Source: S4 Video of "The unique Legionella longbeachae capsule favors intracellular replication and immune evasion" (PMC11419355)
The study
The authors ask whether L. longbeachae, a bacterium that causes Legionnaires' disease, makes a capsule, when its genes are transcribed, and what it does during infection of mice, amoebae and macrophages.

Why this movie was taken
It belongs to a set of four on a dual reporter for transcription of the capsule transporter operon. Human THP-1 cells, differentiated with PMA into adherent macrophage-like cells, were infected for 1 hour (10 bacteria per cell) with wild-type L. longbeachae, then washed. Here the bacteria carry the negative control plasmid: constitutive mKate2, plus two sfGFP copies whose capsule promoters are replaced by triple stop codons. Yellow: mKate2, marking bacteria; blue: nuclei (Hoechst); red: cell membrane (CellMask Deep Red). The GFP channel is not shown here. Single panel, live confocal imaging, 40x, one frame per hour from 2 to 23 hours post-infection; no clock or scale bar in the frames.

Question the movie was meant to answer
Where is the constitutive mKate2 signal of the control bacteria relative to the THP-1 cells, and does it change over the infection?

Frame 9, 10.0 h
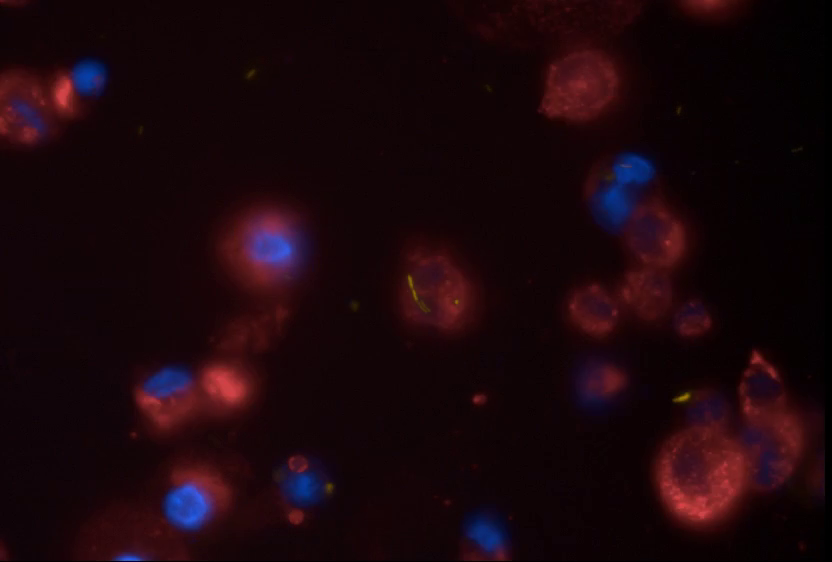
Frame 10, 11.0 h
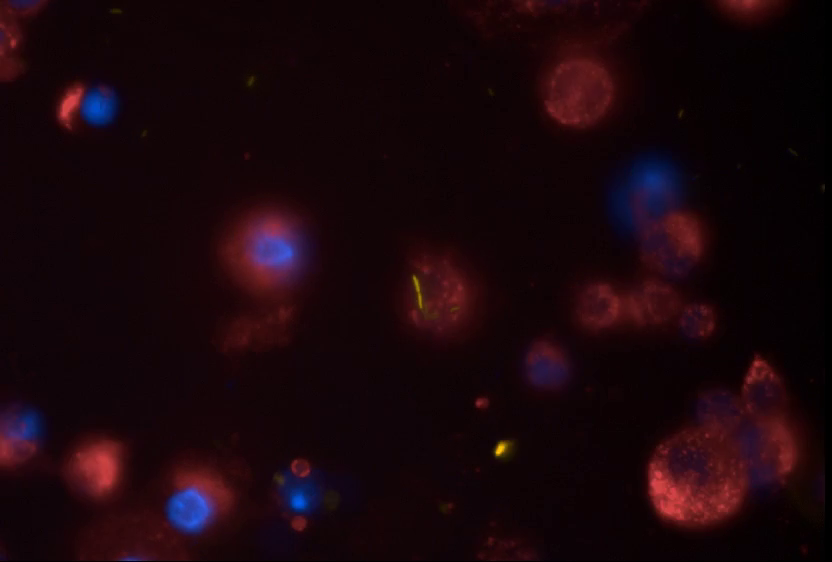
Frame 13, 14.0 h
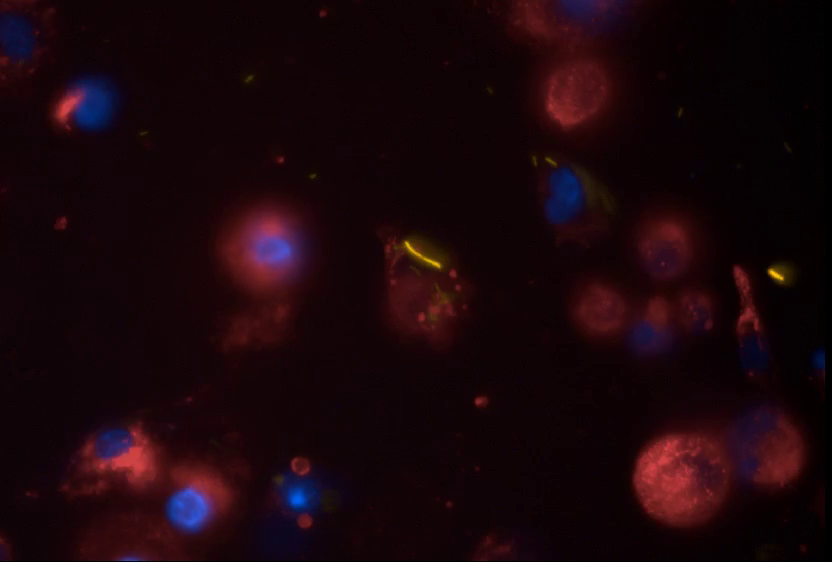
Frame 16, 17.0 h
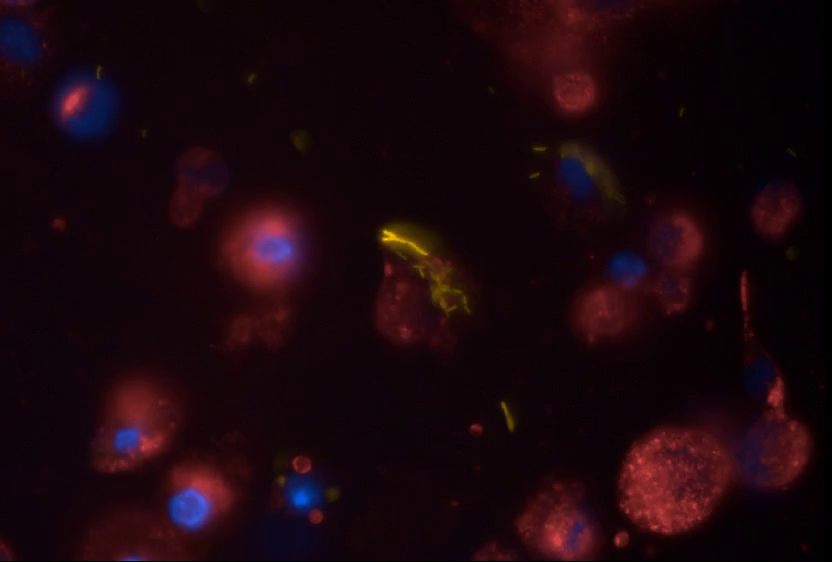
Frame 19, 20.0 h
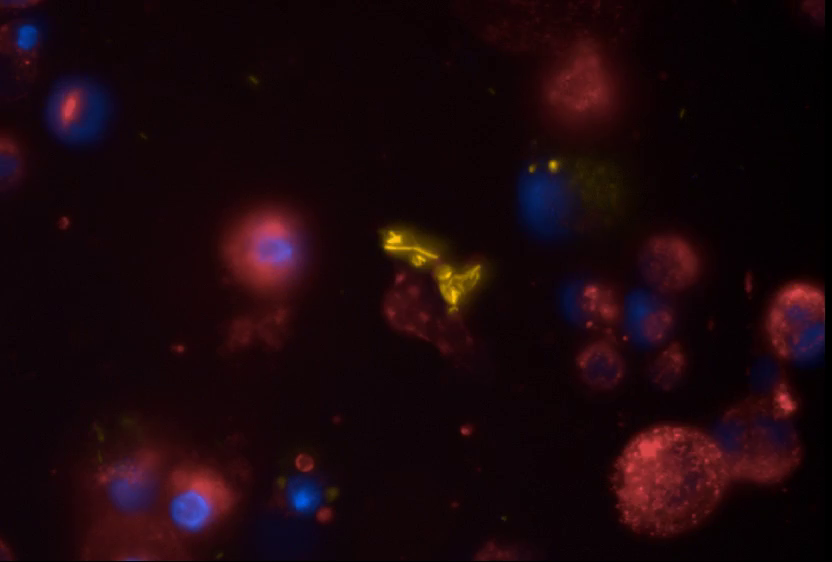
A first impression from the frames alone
Two bacterial groups in one host grow in different ways: the early strand almost stops lengthening while a later group becomes a packed tangle. Seen: the first rod lengthens steadily from 6 h to about 12 h, then the strand keeps nearly the same length to about 20 h and mainly brightens, forks and thickens. Over the same hours the faint bodies across the cell resolve into many short segmented rods and pack into a mass. Inference: the groups may occupy separate vacuoles, descend from different founders, or differ in cell separation (chaining or filamentation versus normal division). The strand may also thicken side by side, below resolution. Known: Legionella can filament, and isogenic bacteria in one host can differ in growth. The background does not predict two growth forms in one cell.

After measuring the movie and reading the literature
Long bacterial pair persists beside dividing short rods
In one infected human macrophage, a bright strand of Legionella, which looks like two long rods joined end to end, almost stops lengthening while shorter rods multiply beside it and across the cell, but one cell filmed hourly at low resolution cannot show that two bacterial types or two vacuoles are involved.

What cannot be tested comes first: there are no raw stacks, septum label, vacuole marker or frames between hours. The claim concerns one strand in one macrophage, out of three hosts with growing bacteria, one of them too blurred to judge.

The reader's picture largely holds. A short rod becomes a chain of about 38 pixels by 9 h, doubling roughly every 1.5 h. The bright strand that remains lengthens only from 39 to 55 pixels between 12 and 20 h. That is a sharp slowdown, not a stop. Meanwhile rods across the cell become a packed mass.

What is the strand? My first answer was the edge of a sheet of dividing bacteria, because its group's signal rises 5.7-fold and a broad halo surrounds it. A better control weakened this. Long strands lying free in S2 have a similar halo, with total-to-core signal of 2.0-2.4. The host strand stays at 1.2-2.5 until 16 h and rises to 2.7-3.4 only at 17-20 h, when parallel rods are resolved beside it. Extra bacteria are therefore shown late, not early.

The strand also keeps one main junction. A dip stays near its middle from 10 to 22 h, and the strand bends there. The same test finds three dips in the 9 h chain. All four sightings of free long strands, perhaps only two objects, also have a single mid dip. The best reading is a pair of elongated rods that delays division while shorter rods multiply nearby. I put this at about even odds: shallow quarter dips, hidden septa and a display near its limit all speak against certainty.

A true difference in growth rate is weaker. From 17 to 22 h the tangle gains 0.32-0.43 doublings per hour, the strand group 0.13-0.16, but the tangle enters focus late. In the S2 host the two groups have equal mKate2 rates, although GFP in S1 rises more in the larger one. Separate vacuoles or founders cannot be told: rods lie between the groups, and the membrane dye is not a vacuole marker.

The paper shows this cell at 22 h in Fig 3B without remark. Unequal growth of isogenic Legionella in one host is published for L. pneumophila (PMC6861284), and filaments inside cells are known (PMC5943596). What is left is a time course of one long pair beside short dividing rods in L. longbeachae: modest, but worth a finer movie.

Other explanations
1. Strand is the edge of a sheet of normally dividing rods. FOR: group signal rises 5.7-fold against 1.4-fold length; total/core exceeds the free strands from frame 16; side rods and end clumps resolved at frames 15-20. AGAINST: halo before frame 16 is matched by free strands; the mid dip persists. About 35%.
2. The groups truly differ in growth rate. FOR: 0.13-0.16 versus 0.32-0.43 doublings/h. AGAINST: the tangle enters focus late and the strand nears the display limit. S2 mixed: mKate2 late rates equal, 0.17 and 0.19, but S1 GFP in the same host rises about 3.9-fold versus 2.5-fold over frames 16-22, and GFP also reports promoter activity. About 35%; can coexist.
3. Separate vacuoles or founders. FOR: separate places; a dark, bright-rimmed space beside the strand in CellMask at frames 13-15. AGAINST: rods lie between the groups at frames 16-18; no vacuole marker. Cannot tell.
4. Focus or display artefact alone. AGAINST: resolved rods. About 5% for the shapes, but it inflates the tangle's fold rise.
5. Non-replicating persisters. AGAINST: strand still lengthens and brightens. About 5%.

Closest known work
Nearest, opened: PMC6861284. L. pneumophila with a Timer reporter: non-, slow- and fast-growing bacteria in different amoebae and within the same host cell, and non-growers in macrophages. Same: unequal growth of isogenic bacteria in one host. Different: species, division reporter, no elongated pair.
Opened: PMC5943596. Filamentous L. pneumophila enters cells, fragments into short rods and replicates; cites filaments in cultured mammalian cells. Same: long and short forms in hosts. Different: filaments are the inoculum; here a short rod becomes a strand inside the host.
Opened, source: PMC11419355, end state only.
Abstracts from search only, not opened: PMC2838875 (clpP mutant elongates); PMC5632677 (Salmonella with different rates in one host).
Left as new: a time course of one long pair beside short dividing rods, wild-type L. longbeachae, one host.

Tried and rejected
Halo as proof of an edge-on sheet: my first reading, withdrawn for frames 12-15 after the long-strand control; the earlier control used only four short rods. Skeleton length as rod number: saturates when rods overlap. Tangle fold rise from frame 11 as growth rate: focus entry. Second S4 host: too blurred, and its bright rods were partly outside the measured crop. GFP from S3: nearly empty until frame 20. S2 mKate2 and S1 GFP disagree on whether that host's groups differ in rate. Search on separate founders and vacuoles: no direct match.

